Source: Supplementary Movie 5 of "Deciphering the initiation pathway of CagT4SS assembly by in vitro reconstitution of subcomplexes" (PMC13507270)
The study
The authors purify recombinant proteins of the Helicobacter pylori Cag type IV secretion system (CagX, CagY and CagM, made in E. coli) and examine how they behave alone and together, using electron microscopy, mass spectrometry and high-speed atomic force microscopy (HS-AFM). There are no cells in this movie.

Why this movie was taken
It is a wide-field view of two of the proteins being combined. CagX (3.33 µM) was first immobilized on APTES-treated mica, where the on-screen label refers to CagX rings; wild-type CagM (142 nM) was then added to the observation buffer. No CagY is present. Nothing is fluorescently labelled: colour shows height, from dark (low) to white (high), with a scale in nm at the right. The height scale differs between the first frame (0 to 7.8 nm) and the last (0 to 9.6 nm), and the last frame may be at a different magnification. Single panel, continuous scanning at 1 s per frame; printed clock 0 to 151 s. Scale bar 50 nm in the first frame.

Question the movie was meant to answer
What, if anything, happens at and around the CagX rings after CagM is added?

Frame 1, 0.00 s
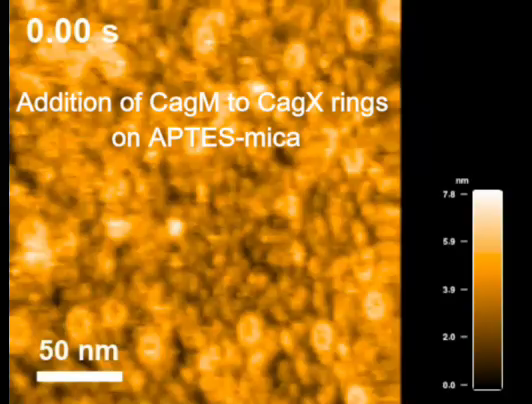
The system is an early piece of the Cag type IV secretion machine, which H. pylori uses to inject CagA into gastric epithelial cells. In the bacterium, CagX (related to VirB9) assembles with CagY, CagT, CagM and Cag3 into an outer-membrane core complex about 40 nm wide, known from cryo-EM to have a 14-fold symmetric cap (PMC7511236). CagX and CagY also form a periplasmic ring beneath it. Here CagX is alone on positively charged APTES-mica, without membrane or CagY, so the experiment asks whether CagM can recognise CagX and build on it or remodel it.

At the start, CagX has already formed rings without a partner: roughly a dozen scattered annuli, about 15–20 nm across, have raised rims around a lower centre. They are much narrower than the complete core complex but close to its periplasmic ring, about 19 nm wide and built in bacteria from 17 copies each of CagX and CagY (PMC13417560). CagX alone may therefore close a ring of about that size, though subunits cannot be counted here. Some rims look open, including a U-shaped one, which could be partial assemblies or rings poorly resolved by the tip. Between them lies a dense granular carpet, probably CagX monomers and small oligomers, with a few taller clumps that may be aggregates. The rims rise only about 2 nm above this carpet. Nothing here can yet be assigned to CagM, and height alone cannot distinguish the two proteins.

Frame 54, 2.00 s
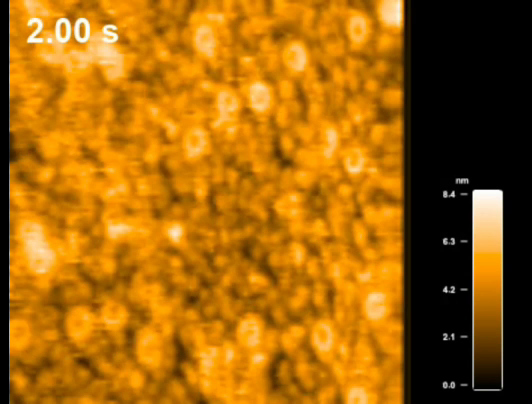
The CagX rings hold their shape and place over these two seconds, with no sign yet that CagM has built onto or dismantled them. Almost every annulus from the start can be found again among the same neighbours, so the CagX subunits stay bound together and the rings stay anchored to the APTES-mica under repeated scanning. Three rings now clear in the upper middle were covered by the title and are not new assemblies. The U-shaped ring is still open on the same side while neighbours scanned by the same tip look closed, which makes a genuine partial ring more likely than a poorly resolved one.

The granular carpet between rings is less constant, its small particles shifting or blurring, probably because loosely held CagX moves or is nudged by the tip. A clump at the upper right edge looks taller, but one such change cannot be assigned to CagM. At 142 nM, CagM may not yet have bound enough to show.

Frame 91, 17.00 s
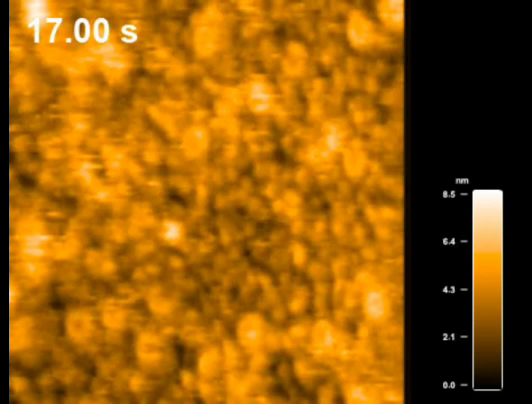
The CagX rings stay where they were, but by 15–17 s most have lost their open centres and read as low, filled mounds. The change is late: rims and central dips are crisp at 7 s and many still show at 10–12 s. CagM may be settling into or over the rings, which would fit a CagX-binding partner. However, the carpet softens at the same time, so a blunter or less closely tracking tip could produce much of this. A ring at the lower left keeps a faint dip, and no ring has clearly widened or broken up, so neither assembly nor disassembly is established.

Between the rings, a tall particle left of centre appears by 4 s, varies in height and is gone at 17 s, while another nearby stays put. The first is probably loosely held protein, either CagM or displaced CagX.

The U-shaped ring looks nearly closed at 10–12 s, and a closed neighbour looks open at 7 s, so my earlier case for a true partial ring is weaker.

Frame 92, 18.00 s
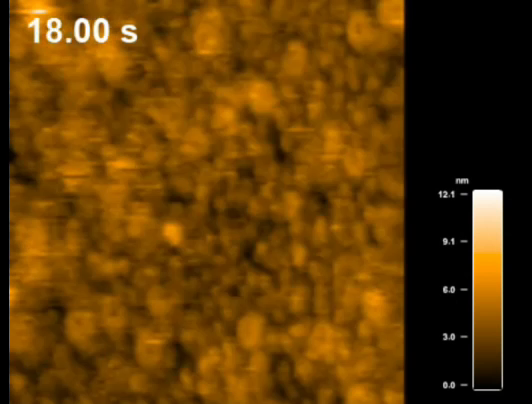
The CagX rings neither gain height nor fall apart over this second. The field looks dimmer only because the height scale stretches from 8.5 to 12.1 nm. Read against that scale, the rings and carpet keep roughly their earlier heights, and the compact tall particle left of centre stays put.

Several mounds, including ones at the lower left and upper right, again show a faint rim and central dip. A stable CagM plug should not come and go this way, so the filled look at 17 s was probably at least partly a resolution effect. Brief CagM visits remain possible.

The livelier part is material on top: short scan-line streaks cross a few rings and the carpet, and the clump at the upper left edge shrinks to a bright streak near the top of the new range. Loosely held protein, either CagM touching down or displaced CagX, is probably being caught by the tip, although momentary tip instability would look similar.

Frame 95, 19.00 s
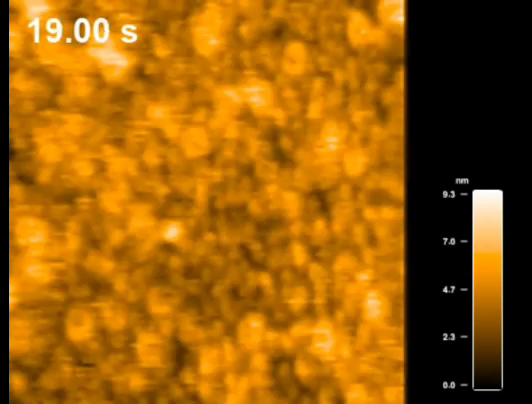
The CagX rings stay intact, and most gain no real height in this second, so CagM cannot yet be said to gather on them. The field brightens because the height scale drops from 12.1 to 9.3 nm; read in nanometres, the upper-middle pair, the ring near the right edge and the compact particle left of centre keep their heights.

Ragged patches do cross a few sites, about 0.8 nm higher over the upper-left clump and about 0.4 nm higher over a ring at the lower right. Their edges are streaky, as expected if protein moves while the tip crosses it. CagM touching down on CagX would fit, but rises of this size also came and went between earlier scans, and tall objects disturb the tip most. Rings at the lower left and upper right of centre keep a faint central dip. Only persistence over several scans would strengthen the case for CagM.

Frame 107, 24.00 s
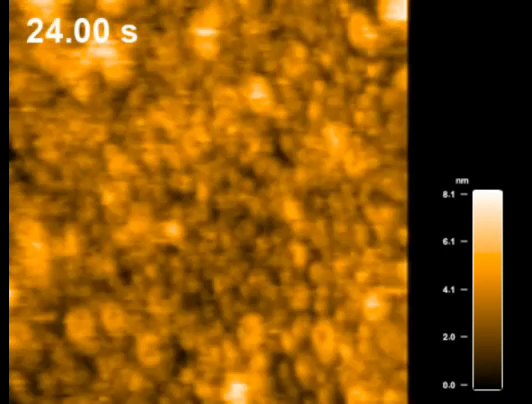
CagX keeps its ring architecture over these five seconds, and protein contacts with it remain brief. The lower-right ring, ragged at 19 s and again at 22 s, shows a central dip by 24 s, as do two neighbouring rings at the lower left, so the earlier filling was neither permanent nor general.

One site changes more slowly. The mound near the lower right edge, a ring at the start, now averages about 0.5 nm above its height in the first 12 s, although it varies from scan to scan. CagM held on CagX could do this, but so could rearranged or displaced CagX. The right-hand member of the upper-middle pair also looks tall, but is no taller than at the start.

A new tall particle, about 2 nm above the site's earlier height, appears among the bottom rings only at 24 s, perhaps CagM or displaced CagX landing. The compact particle left of centre stays put but looks somewhat lower. No ring has clearly grown or come apart.

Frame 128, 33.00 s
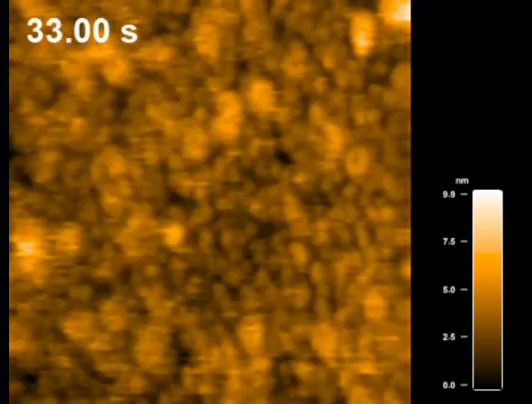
Protein now appears to stay on a few CagX sites for several seconds, the best hint so far of CagM holding on. Near the upper right corner, a CagX annulus is an open hook at 26–27 s, then becomes a compact mound about 1.5–2 nm higher by 28–29 s and stays raised through 33 s. The left-hand member of the upper-middle pair, low at 24 s, also rises by about 1 nm at 27–28 s and remains, though its outline varies.

CagM docking in or over CagX could explain this stepwise gain, as could displaced CagX or a rearranged rim; the hook's side arm disappears as its body rises. The tall particle among the bottom rings lasts until about 32 s but is no longer prominent at 33 s, so capture can be reversible. The left-edge clump gains about 2 nm at 33 s, but needs further scans.

The mound near the lower right edge dips at 27 s and recovers by 28 s, which shows how much a height can vary between scans. Most CagX rings stay put; the lower-left ones blur while a right-hand ring keeps its dip, so there is no general conversion.

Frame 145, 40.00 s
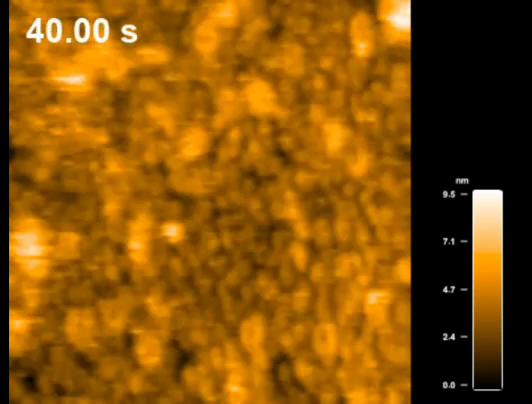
CagX sites seem to gain and lose material one at a time rather than filling up together. The left-hand member of the upper-middle pair, raised since about 27 s, breaks up around 35 s and is low again by 40 s, so the gain I noted there lasted only about 8 s. A site beside the compact particle left of centre does the opposite: it is broad and low at 33–35 s, steps up by about 1.2 nm at 36 s and holds that height, though its outline varies. The mound near the upper right corner has lost about half of its extra height by 40 s, 12 s after its step. Among the bottom rings, a tall particle returns at 37 s where one had left by 33 s, so that site can capture protein repeatedly.

Reversible CagM docking would explain this traffic, but displaced CagX hopping between sites would look the same. The left-edge clump stays tall throughout, so its rise was not a single-scan flicker, though it looks more like an aggregate than a ring.

Several rings along the bottom show clear central dips again, including the blurred lower-left one, so CagX rings survive without being capped or dismantled.

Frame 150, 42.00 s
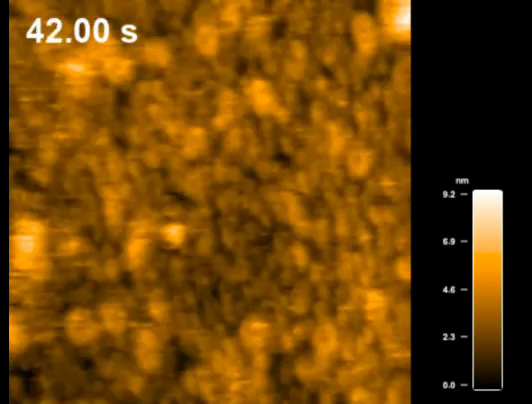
The CagX rings persist over these two seconds, while two of the sites that had gained height give it up, so what was held there was loosely or reversibly bound. The height scale barely changes (9.5 to 9.2 nm), so the differences are not a display effect. The site near the upper right corner is back at its earlier height by 41 s, about 13 s after it rose. The tall particle among the bottom rings also sinks by 42 s. A low patch next to the left-edge clump turns streaky at 41 s and is mostly gone at 42 s, as expected if weakly held protein leaves or is swept off by the tip.

Not every gain is lost: the mound beside the compact particle left of centre looks thinner but keeps the extra 1 nm or so that it gained at 36 s. CagM dissociating from some sites and staying at others would fit, as would displaced CagX or uneven tip tracking. Meanwhile a lower-left ring shows a rounded rim and central dip at 41 s, and one at the right shows a dip at 42 s. There is still no sign of stable CagM capping or ring disassembly.

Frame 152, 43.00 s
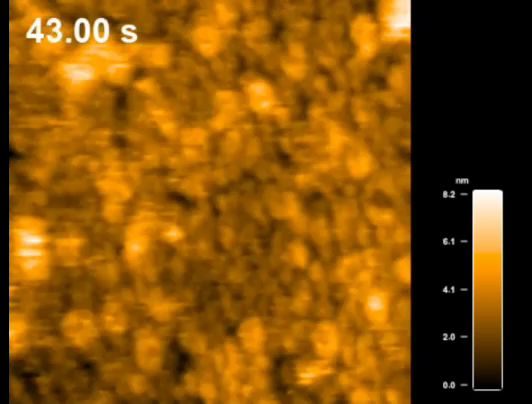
Protein on the taller CagX sites shifts within single scans, with no net build-up. The height scale drops from 9.2 to 8.2 nm, enough to explain most of the general brightening. The mound near the lower right edge shows a compact top about 0.5 nm higher, no more than it often varies between scans. A streaky patch appears among the bottom rings, and the upper-left mound broadens. Meanwhile the compact particle left of centre loses about 1 nm and shrinks to a low streak, as if it is being nudged or poorly tracked. The mound beside it keeps its height.

Reversible CagM contacts would fit the patch, but so would mobile CagX, or a tip tracking tall objects unevenly: the left-edge clump is cut into alternating scan lines. The ring at the right loses the dip it had a second ago, while lower-left and lower-right rings keep theirs, so CagX rings remain assembled and mostly uncapped.

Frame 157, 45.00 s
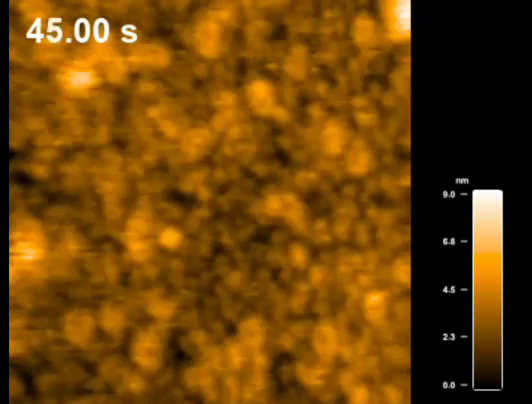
The CagX layer stays in place while the taller sites again lose or regain height within a second or two, so most of these short changes cannot be called CagM binding. The height scale rises from 8.2 to 9.0 nm, which explains much of the general dimming.

The compact particle left of centre is tall and rounded again at 44 s and keeps its place at 45 s, though lower, so its streak at 43 s was probably a tip-tracking lapse. The streaky patch among the bottom rings is gone by 44 s, as expected for a brief protein contact or tip disturbance. The mound beside the compact particle varies by about half a nanometre but stays above its height before 36 s; it is so far the most durable gain, and CagM or displaced CagX could supply it.

Right of centre, an arched, roughly ring-sized object becomes clearer at 44–45 s. It could be a partial CagX rim or newly gathered protein, but one or two scans cannot establish assembly. The lower-left rings blur into low mounds without gaining height, which argues against capping.

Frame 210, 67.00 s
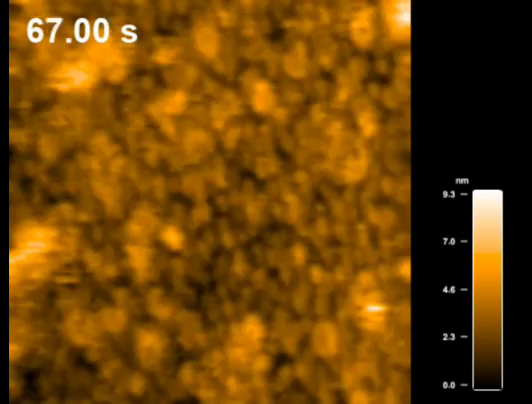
Protein builds up at three places over these 22 s, while most of the CagX layer keeps its arrangement. Left of the upper-middle pair, a low, streaky area becomes a mound about 1–1.5 nm higher at 55–56 s and is still there at 67 s, though smaller than at 59 s. The mound near the lower right edge sinks slightly by 52 s, then rises and lengthens through 63 s; its bright streak at 67 s suggests a loose or poorly tracked top. From about 60 s a bottom CagX ring, steady at about 13 nm wide until then, fills and spreads to 17–19 nm, while the ring to its right stays about 15 nm. CagM gathering on and beside CagX would explain all three, but so would displaced CagX or aggregation.

Elsewhere binding looks reversible. The site near the upper right corner, low since 41 s, shows a clear rim and dip at 56 s and gains about 1 nm again from 61 s, so its CagX annulus survived the earlier cover. The mound beside the compact particle keeps most of its gain throughout. The arched object I noted at 45 s grows until 54 s, collapses within a second and is gone by 67 s, so it was not a stable new ring.

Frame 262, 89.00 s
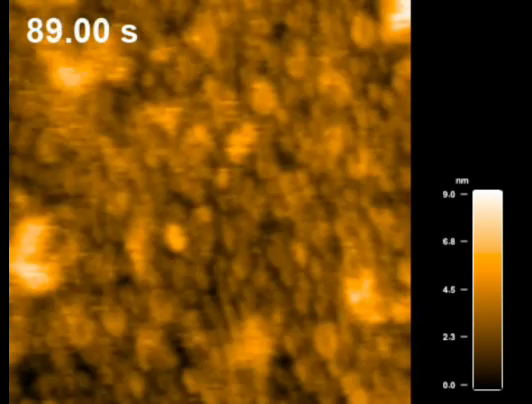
Protein is settling at a few sites and staying for tens of seconds, while elsewhere it still comes and goes, so CagX is not being capped evenly. The mound near the lower right edge, only a streaky top at 67 s, is compact by 78 s and still tall at 89 s, with a lower extension toward the edge. The filled bottom ring becomes a broad, fuzzy mound that reaches 21–24 nm wide from about 80 s, while the ring to its right stays about 15 nm wide. The same tip scans both, so protein added around that one CagX ring is more likely than a blunted tip. Just below and left of the right-hand member of the upper-middle pair, a patch appears by 84–85 s and stands roughly 1–2 nm higher at 89 s, too recent to call bound.

CagM collecting on CagX would fit, but aggregation would too, especially for the left-edge clump, which becomes broader and two-lobed. The mound I reported left of the pair at 67 s sinks by about 74 s and is back only as a flat patch, so that gain was reversible. The ring near the upper right corner peaks at 78 s, then shows its dip again by 85 s. Granules look stretched late on, probably from drift or the tip.

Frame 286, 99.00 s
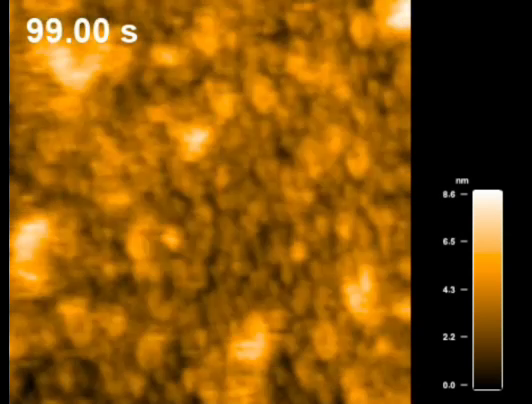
Protein on the CagX layer keeps changing sites, most clearly in a swap below the upper-middle pair. The patch I called too recent to be bound lasts until about 92 s, turns streaky at 94 s and is gone by 97 s, so it was short-lived. The low mound just to its left rises by roughly 2 nm at 97 s and is still tall at 99 s. CagM, or displaced CagX, may have moved between neighbouring sites, but separate release and capture would look the same, since no transfer is visible.

The fuzzy mound among the bottom rings and the one near the lower right edge persist, but their tops peak and sink from scan to scan, as expected for a lasting base with loosely held protein on it. The upper-left clump becomes a curved ridge around a lower patch by 94–97 s; one irregular, tall object is not evidence of a new ring. Several bottom CagX rings keep faint rims, so neither capping nor disassembly is general.

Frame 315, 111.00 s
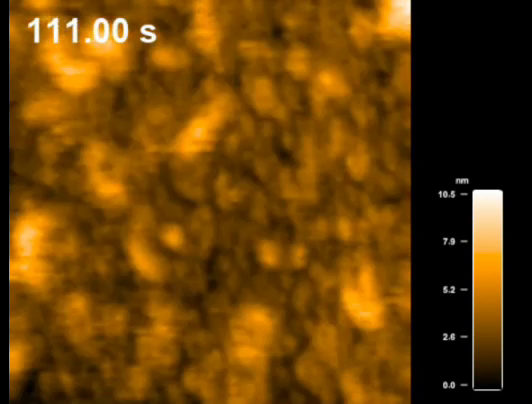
Protein is now extending sideways between neighbouring CagX sites as well as stacking on single ones. The mound below the upper-middle pair lengthens from about 103 s until it meets the pair's left-hand member, and the two remain one slanting ridge through 111 s. Up-left of the compact particle, a low site rises by roughly 2 nm at 104 s and is still raised. To the right of the compact particle, a small particle steps up by about 2 nm at 106 s and stays. CagM bridging or collecting on CagX would explain this. CagM linking to itself would too, since it forms filaments on APTES-mica without CagX in this study's CagM-only recording, as would lateral aggregation of mobile CagX.

The mound beside the compact particle becomes a curved ridge, about 35 nm long, with a faint arc facing it across the particle by 106–111 s. This outline is far wider than the CagX rings, but too incomplete to call a new assembly.

The general dimming at 111 s is mostly the scale rising to 10.5 nm. Several bottom ring rims blur as granules stretch, probably drift or tip effects, so disassembly is not shown.

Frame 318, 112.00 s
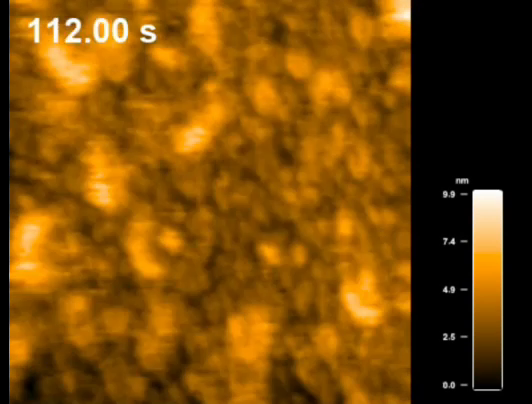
Protein on the CagX layer is still loose at the top but stays on the same sites, with no new one captured in this second. The drop in height scale from 10.5 to 9.9 nm accounts for part of the general brightening, but not for the site up-left of the compact particle. That site was a hooked mound around a small dip and is now filled and about 1–1.5 nm higher, with ragged, streaky edges. CagM landing there would fit, as would displaced CagX or poor tip tracking on a tall object, and one scan cannot separate them.

The slanting ridge still links its two CagX sites, but its height now gathers at the lower end and the upper arm looks thinner, so the bridge is probably loosely packed rather than a rigid assembly. The curved ridge and compact particle keep their places, while the arc facing them stays faint, giving no support for a wider ring closing. The small particle to the right also holds.

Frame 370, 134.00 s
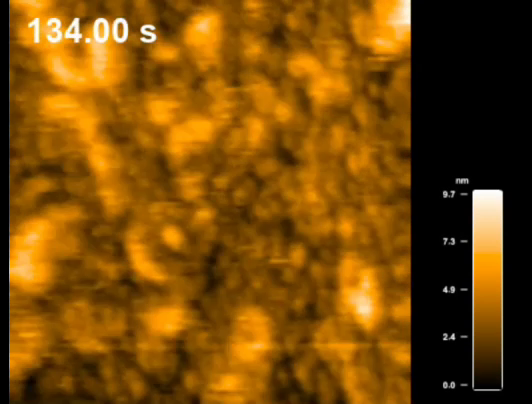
Protein on the CagX layer is now joining into longer structures and also thickening around some rings. The mound up-left of the compact particle narrows by 123 s, links to the patch beneath the upper-left clump by 127 s, and forms a continuous strand through 134 s. It is longer but lower than the original peak, so existing protein may have spread as well as new protein joining. CagM cross-linking CagX would fit, as would CagM filaments forming by themselves or lateral CagX aggregation; stretched granules suggest that drift or tip drag exaggerates its slant.

The widened bottom ring now shows its lower centre again in scans averaged between 112 and 134 s. It is about 24 nm wide, its crests are about 12–14 nm apart instead of 7, and the ring to its right is unchanged at about 15 nm until at least 124 s. CagM added around the outside of CagX, leaving the centre open, would fit. The ring at the top middle also rises by 1–2 nm at 115 s and broadens to about 24 nm, without a clear dip.

The upper-left clump splits into two lobes by 123 s and becomes a broad U around a low centre by 130–134 s, though the label hides its top. Elsewhere, links are reversible: the slanting ridge loses its upper arm by 119 s, and the small particle to the right is gone by 133–134 s. The curved ridge and compact particle persist.

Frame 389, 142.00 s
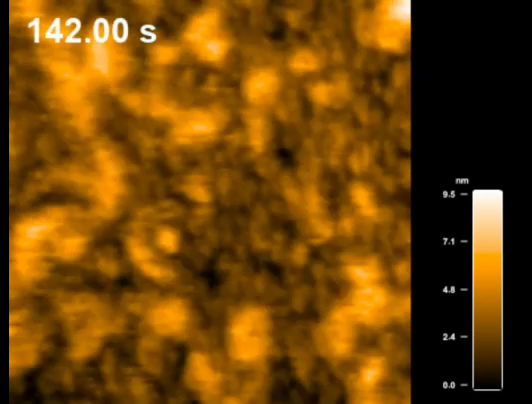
The protein links between CagX sites are flexible and can break, so the longer structures are not rigid polymers. The strand up-left of the compact particle is whole at 135 s, and its lower end bends toward the left-edge clump at 136 s. It straightens again by 139–140 s and is split in two by 142 s. The U I called broad around a low centre fills in within a few seconds and is an irregular clump by 137 s, so it was probably a transient arrangement of aggregated protein.

Other sites gain protein and keep it. The right-hand member of the upper-middle pair, about 14 nm wide until 130 s or so, rises by about 1.5 nm at 136–137 s and spreads to about 22 nm by 140 s. The mound near the lower right edge gains a neighbour at 137–138 s, and by 142 s they form a branched cluster that takes in the previously unchanged ring there. The widened bottom ring stays broad, with a shallow dip. CagM binding and cross-linking CagX through weak contacts would fit, as would CagX aggregation or tip drag.

The curved ridge and compact particle persist without the facing arc closing into a ring.

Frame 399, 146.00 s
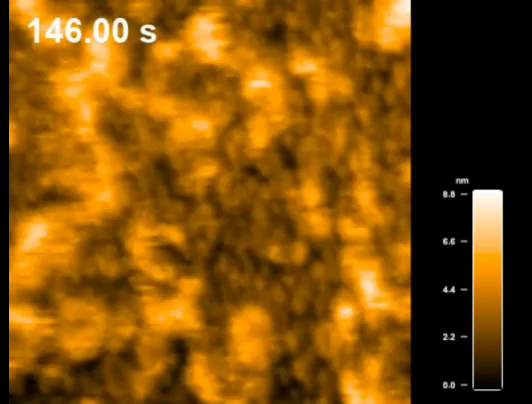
The protein clusters on the CagX layer keep reconnecting as well as breaking, which points to weak contacts. The strand up-left of the compact particle, split at 142 s, is continuous again by 146 s and curves down to the left-edge clump. CagM reversibly cross-linking CagX would fit, as would CagX self-aggregation. The fall in height scale from 9.5 to 8.8 nm explains much of the general brightening, but not this new outline.

The compact particle, which I said persisted, shrinks and looks clipped at 143–144 s. By 146 s it is no longer separate, and the curved ridge has gained an upper arm, forming a C around a low centre. The particle may have shifted into the ridge, but the tip could also have dragged or poorly tracked it, as at 43 s. One scan does not establish ring assembly.

A lower-left mound at the site of an early ring shows a rounded rim and central dip again at 146 s, as does the widened bottom ring. Both rims lie farther out than at the start, so these CagX rings have probably kept an open centre while gaining protein around the outside, rather than surviving bare. The lower-right cluster remains, though its tops rearrange.

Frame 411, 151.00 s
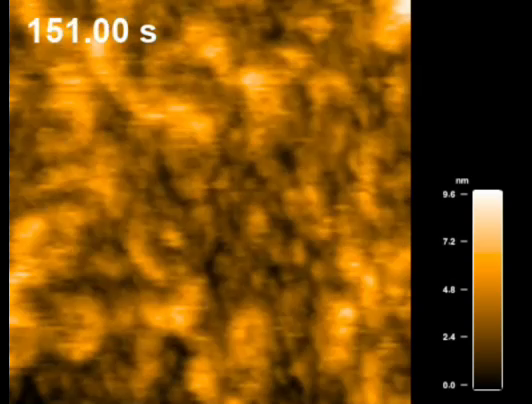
The protein clusters are still trading contacts at the end, with no closed new assembly. The C I described at 146 s was not a real ring: by 147 s its upper arm is gone and the compact particle again stands apart from the curved ridge, where it stays through 151 s. The strand up-left of it weakens from about 149 s and is low and patchy at 151 s, while a neighbouring link, from the upper-left clump to the patch below the upper-middle pair, thickens. In the lower-right cluster, the right-hand member loses roughly 1–2 nm by 149–150 s and its neighbour lengthens at 150 s, though no transfer is visible.

The bottom ring and a lower-left one still show dips within rounded rims, at the same sites as early CagX rings but wider: the bottom one is about 22 nm across against 13–14 nm at the start. Protein has therefore probably been added around some rings without closing their centres. Overall, the CagX layer has become more clustered over 151 s. CagM binding around CagX and weakly cross-linking it would fit, but without a matched CagX-only control, self-aggregation and tip drag remain possible.

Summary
CagX and CagM belong to the Cag type IV secretion machine of *H. pylori*. Here CagX starts on APTES-mica as about a dozen rings, 15–20 nm across, close to the size of the bacterial periplasmic ring of CagX and CagY (about 19 nm, PMC13417560), in a granular carpet. The rings hold their places. Many central dips fade by 17 s, but fine carpet detail fades with them and some dips return, so CagX was not generally plugged or dismantled.

From about 28 s, protein builds up on single sites by 1–2 nm. Some gains last seconds (8 s and 13 s); others, such as one from 36 s, last to the end. Ground standing more than 1.5 nm above the median covers about 6% of the field until 50 s, then climbs steadily to about 16%. One bottom ring widens from 13 to 24 nm between 60 and 80 s and by 112 s again shows a low centre. From about 103 s, protein also joins neighbouring sites: a slanting ridge by 111 s, then a strand at 127–134 s that bends, splits by 142 s and rejoins by 146 s.

CagM gathering around CagX and weakly linking it fits best, but unlabelled height cannot tell the proteins apart.

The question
The movie answers this partly. After CagM addition, protein gathers on, around and between CagX sites, unevenly and often reversibly. The first frame shows separate rings, 24 s shows rings largely intact, 111 s shows a ridge between sites, and 151 s shows broad clusters, with dips in a few widened mounds. I saw no ordered CagX–CagM double ring, uniform capping or clear ring disassembly. CagM is the likely cause: in this study's close-up labelled as CagM associating with and dissociating from a CagX ring, loose protein also spreads outward while the centre stays open. Two companion recordings urge caution. CagM alone forms filaments on APTES-mica, so strands need not be CagX links. A lone CagX ring opens within about 5 s of faster scanning, so lost outlines need not be due to CagM. This movie has no matched CagX-only control and does not mark CagM's arrival.

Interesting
CagX rings gain width one at a time. The bottom ring widens from 60 s and the right-hand member of the upper-middle pair from about 136 s, while the ring beside the bottom one stays about 15 nm wide until at least 124 s. Fine carpet detail is steady after about 45 s, so a blunted tip is unlikely. CagM may add around CagX once a first contact has formed. Confidence is moderate that the widening is real, and low that it is CagM. Repeat without CagM at the same scan rate.

Protein gathers mainly where CagX was already tall, while the carpet right of the compact particle stays low. CagM may prefer oligomeric CagX. Confidence is low to moderate, because tall objects also disturb the tip. Count binding times on rings and carpet at several CagM doses, and include bare APTES-mica.

Links bend, break and reform (134–146 s). Weak, multivalent contacts might let early assemblies correct themselves before other partners lock them. The movement is fairly clear, its cause uncertain: high-speed AFM can pull apart even streptavidin–biotin (PMC7496922). Test CagM interface mutants, lower tip force and CagM washout.

